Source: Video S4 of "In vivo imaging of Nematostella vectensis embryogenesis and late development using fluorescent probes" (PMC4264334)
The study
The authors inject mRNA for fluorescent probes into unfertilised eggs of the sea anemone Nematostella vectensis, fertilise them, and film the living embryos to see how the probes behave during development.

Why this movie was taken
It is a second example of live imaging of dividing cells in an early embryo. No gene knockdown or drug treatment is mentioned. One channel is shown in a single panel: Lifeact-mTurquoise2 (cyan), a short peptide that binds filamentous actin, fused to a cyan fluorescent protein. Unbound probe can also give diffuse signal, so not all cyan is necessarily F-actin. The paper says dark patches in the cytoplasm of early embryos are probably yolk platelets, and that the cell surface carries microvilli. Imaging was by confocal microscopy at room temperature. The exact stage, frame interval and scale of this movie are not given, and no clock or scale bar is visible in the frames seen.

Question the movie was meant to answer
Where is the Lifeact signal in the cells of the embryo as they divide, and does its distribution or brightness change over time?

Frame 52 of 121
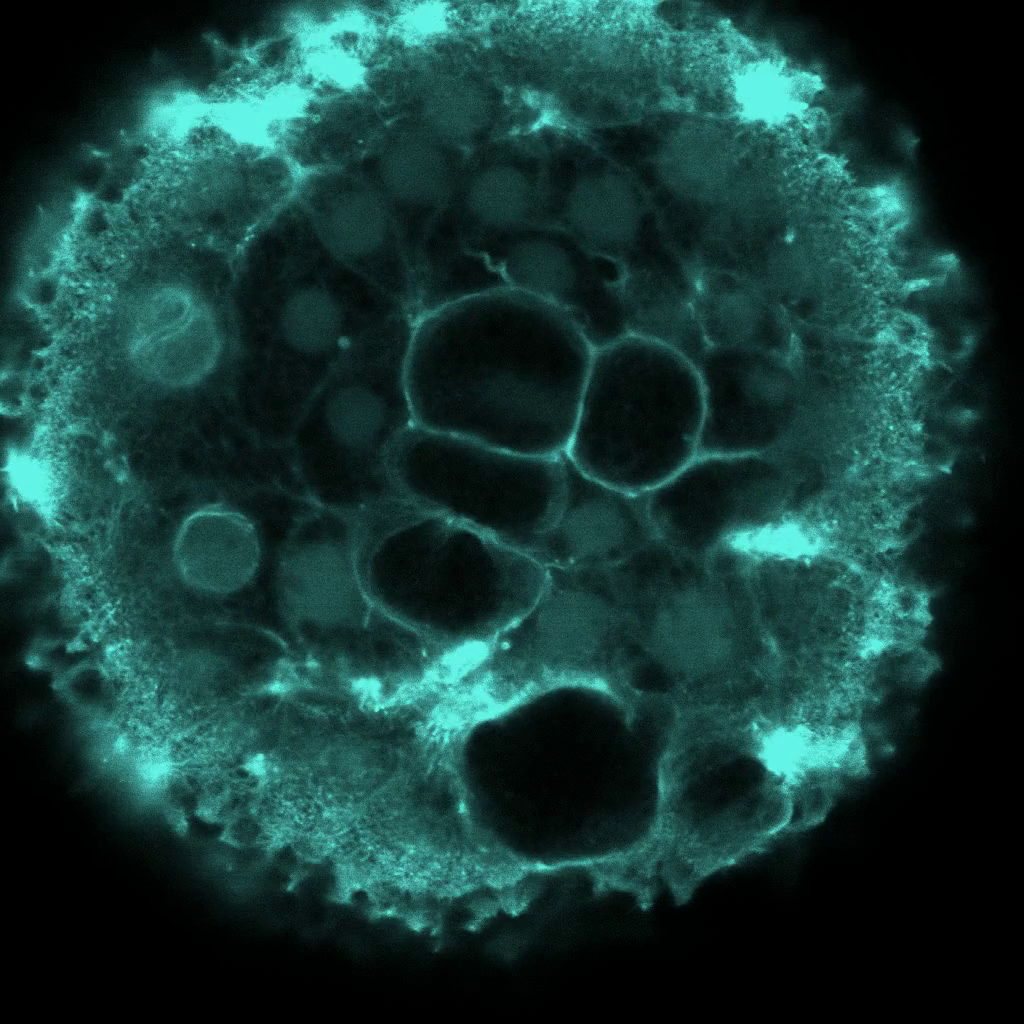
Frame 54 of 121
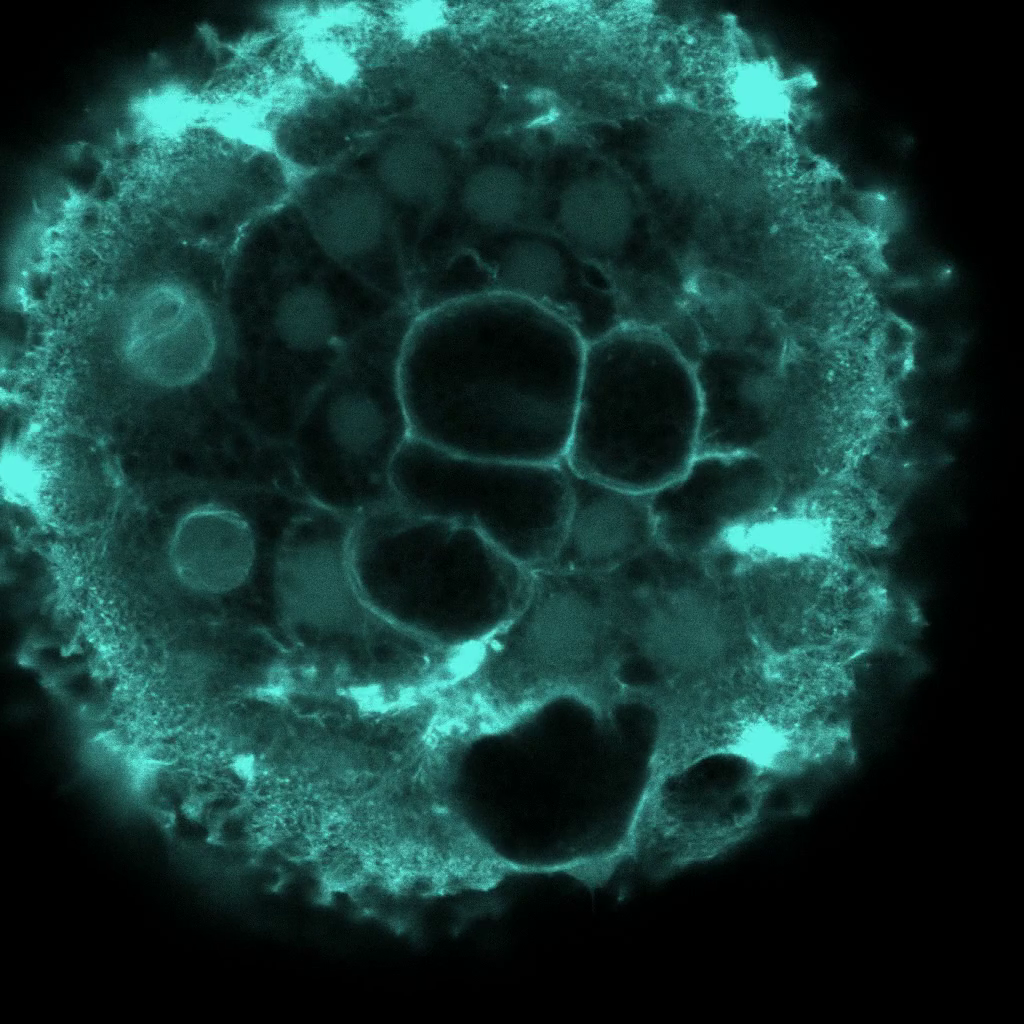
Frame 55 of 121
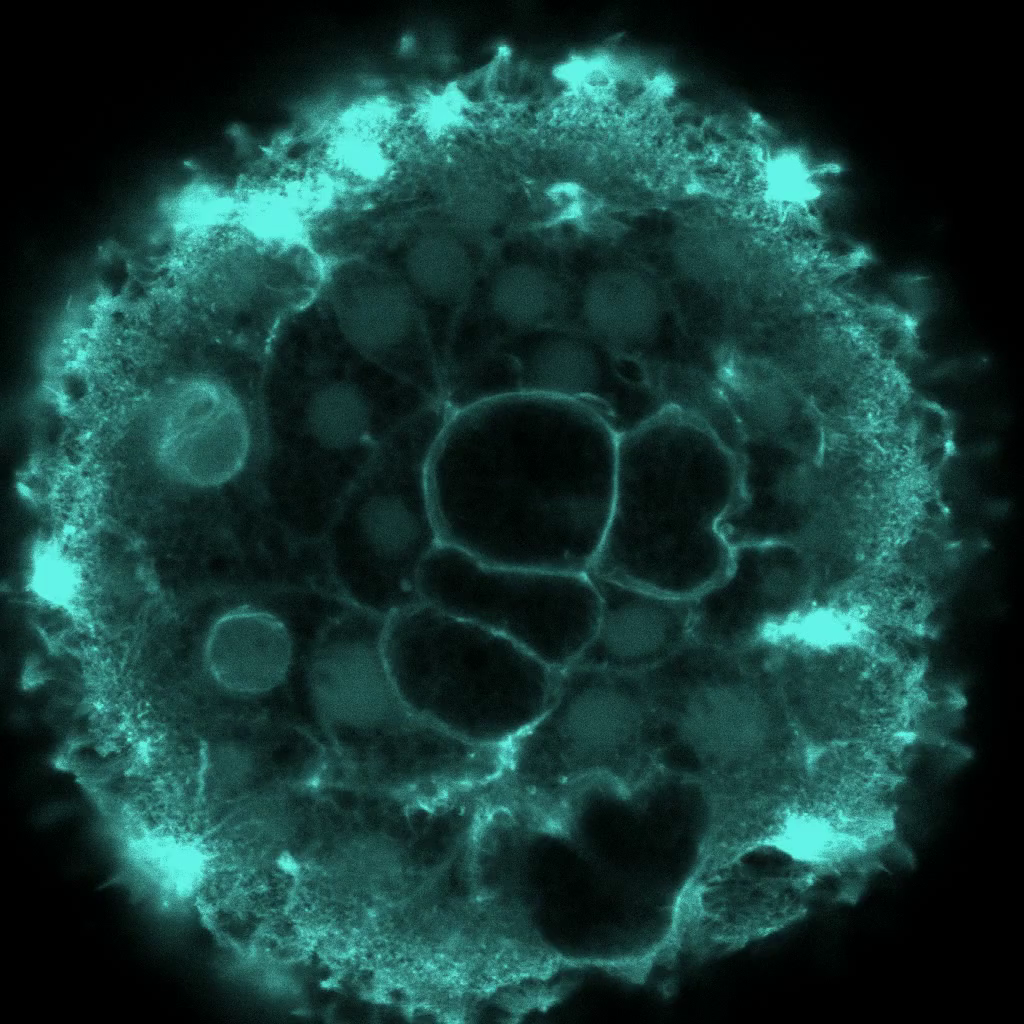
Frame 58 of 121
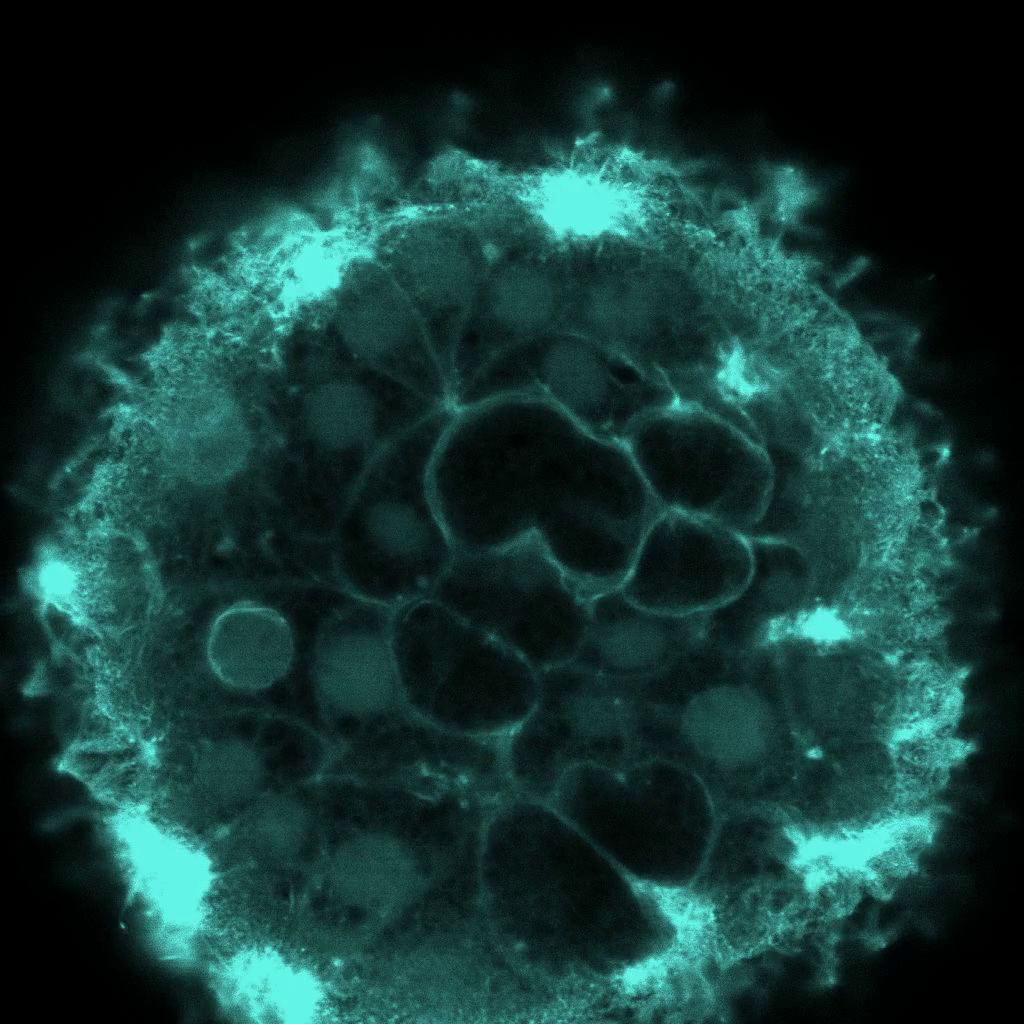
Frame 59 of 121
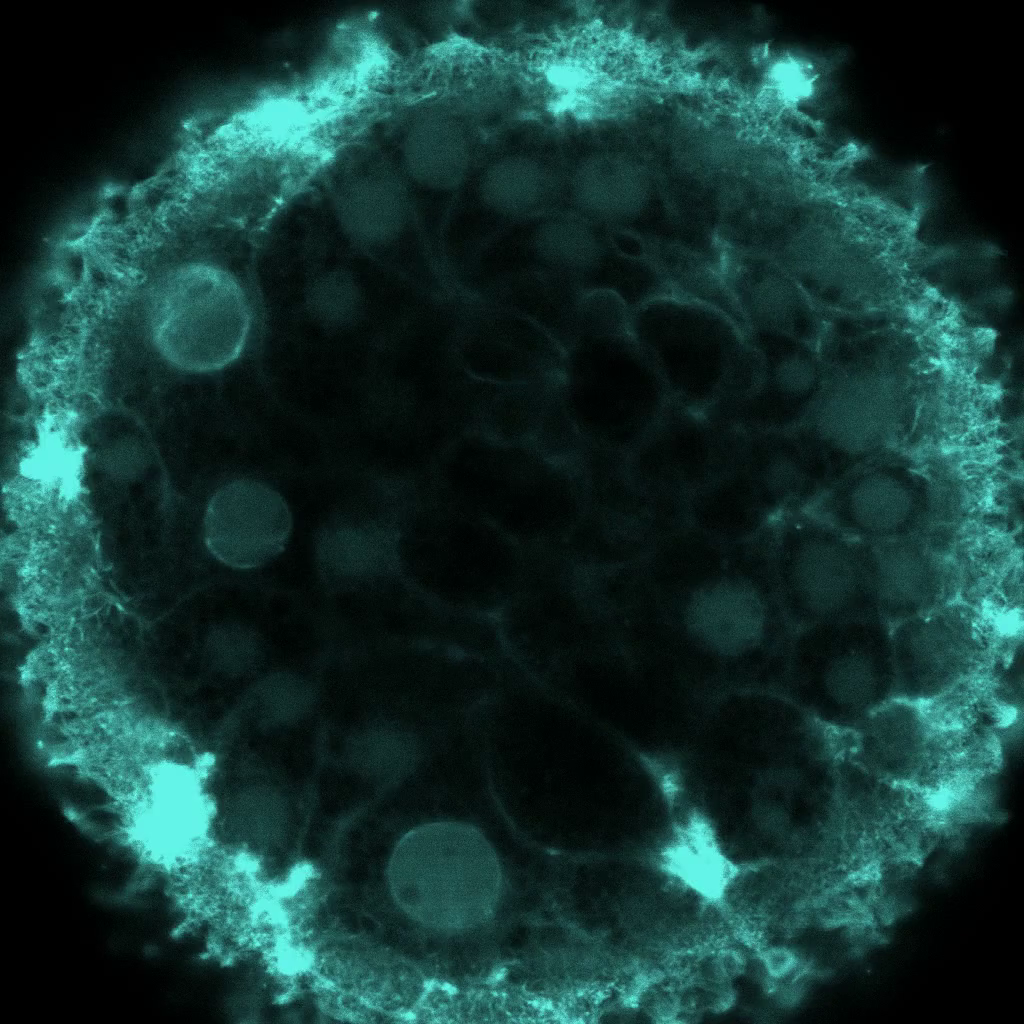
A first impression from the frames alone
A nucleus covered in Lifeact ridges unfolds, looks larger and gains an even actin rim without dividing. Seen: looping ridges persist from about frame 52 to 86, then disappear over frames 90-96 as a strong, even rim appears. By my rough reading of the close-ups, the profile is wider at frames 96-100 than at frame 62. The nucleus stays round and its cell does not round up. Inference: a wrinkled, actin-decorated envelope may be a surface reserve that smooths as the nucleus swells, moving actin from ridges to a continuous shell. This differs from the fast rim-then-crumple sequence in dividing cells and could be a separate interphase or stalled state. A slow drift of the section toward the equator could also turn ridges into a rim and widen the profile, although the change between frames 86 and 96 comes with no obvious field jump.

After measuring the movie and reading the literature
Nucleus 'unfolding' is probably a shifting focal plane
One nucleus in a sea anemone embryo seems to lose its actin-bright folds, swell and gain a smooth actin rim, but a neighbour that changes the opposite way and two sudden refocusing steps suggest that the microscope section mostly slid from its folded top towards its middle.

The test that would settle this, a z-stack through the nucleus, does not exist for this movie; what follows on focal drift is inference.

In one nucleus (A) of one embryo, looping Lifeact ridges fade over frames 84-100 while the profile widens from 56.8 to 63.7 px and rim/centre intensity rises from 1.15 to 1.81, without division. That is real in the pixels and is not bleaching or a field jump.

The proposed biology, a wrinkled envelope smoothing as the nucleus swells, is not supported. The nucleus just below (B) changes the opposite way. Radii of A and B are opposed over 82-100 (rho -0.83) and over 59-81 (rho -0.71), where short-term fluctuations are opposed as well (-0.43). Three of six other usable neighbours change by more than three times tracking noise, two shrinking and one growing; the other three barely change. Two abrupt depth steps alter A at once: at 58-59 a blurred cap becomes a rimmed profile that loses its rim again within two frames, and at 101 the rim falls from 1.81 to 1.38 while B is reduced to a striated patch. Fixed-size spheres can reproduce both nuclei with similar plane travel.

Several results weaken this. Over 82-100 itself the detrended A-B coupling is absent (-0.13), so the key interval rests on opposed trends. Rim strength differs at equal radius before and after 101, perhaps through loss of contrast with depth, which is untested. Ridge contrast does not follow radius over 59-81. A's widest level was not sampled before frame 90, so a real rim gain there remains possible. I put drift as the main cause at 83%, drift plus real rim gain at 10%, true unfolding at 5%.

The fold is also older than reported: the same curl is present at frame 1, and matches at frames 1-8 and again from 50. It is a lasting feature of the cap.

The source paper describes Lifeact rims and folding in dividing cells within minutes (Figures 2-5) and does not describe this nucleus; its Figure S1 could not be seen. Smoothing of surplus envelope is an existing idea in cultured cells. No other opened movie resolves such nuclei (0 of 5). What is left is a small lead: two nuclei keep folds or a rim while neighbours divide, cause unknown.

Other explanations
1. Mostly drift plus a real rise of rim Lifeact in A: about 10%. For: rim/centre 1.8 is near the paper's ~2-fold flash; the equator was not sampled earlier; rim differs at equal radius before and after 101. Against: it falls in a single frame with the change of plane; no breakdown by frame 120. Loss of signal and contrast with depth could cause the difference; untested.

2. Real swelling and unfolding of an actin-coated envelope (first reader): about 5%. For: smooth change without a field jump, and weak detrended coupling to B over 82-100. Against: opposite change of B in two intervals, mixed changes of neighbours, profile smaller after 101, and state changes at refocus.

3. A itself rotating or moving in depth, folds leaving the section without stage drift: about 2%. For: A moves laterally by tens of px over 80-100. Against: B, F and I change too.

4. Bleaching, scaling or saturation as the cause: under 1%. Frame mean is about constant at 50-57 over 80-100 and very few pixels are saturated.

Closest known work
Nearest: PMC4264334 (source, opened). Same probe, nuclear Lifeact rim and folding, but in dividing cells within minutes; no unfolding or swelling claimed.
PMC13650492 (opened, passages): nuclear wrinkles as excess envelope area that smooths or forms with nuclear rounding; the surface-reserve principle, in human epithelial cells with lamin B1 and z-stacks.
PMC7028370 (opened, passages): Arp2/3 F-actin shell on the starfish oocyte nuclear envelope, rupture within about two minutes; A does not break down in view.
PMC10214854 (opened, passages): nuclear F-actin in zebrafish cleavage embryos, enriched at the periphery before breakdown; no persistent ridges in the passages read.
PMC12868199 (abstract only): perinuclear actin rim in various cell types after force or migration signals.
Left as new after these: only the long persistence of Lifeact folds or rim in 2 nuclei (A, B) of 1 embryo; cause untested.

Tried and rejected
Steepest-gradient edge fit was noisy on A's surface-facing side, so a half-maximum edge was used. First tracker for B had a wrong start and was redone. Embryo outline as depth gauge: uninformative over 59-100. Nucleus C: rejected as depth gauge because it turns star-shaped. Detrended coupling: supports common motion for A-B over 59-81 and 59-100 (rho -0.29) but not over 82-100, and not for most other neighbours. My earlier claim that appearance follows depth and not time was too strong, because rim differs at equal radius across 101; withdrawn. Template matching is not informative for most of frames 12-48. Searches found no report of unfolding actin-ridged nuclei in embryos; open papers only.

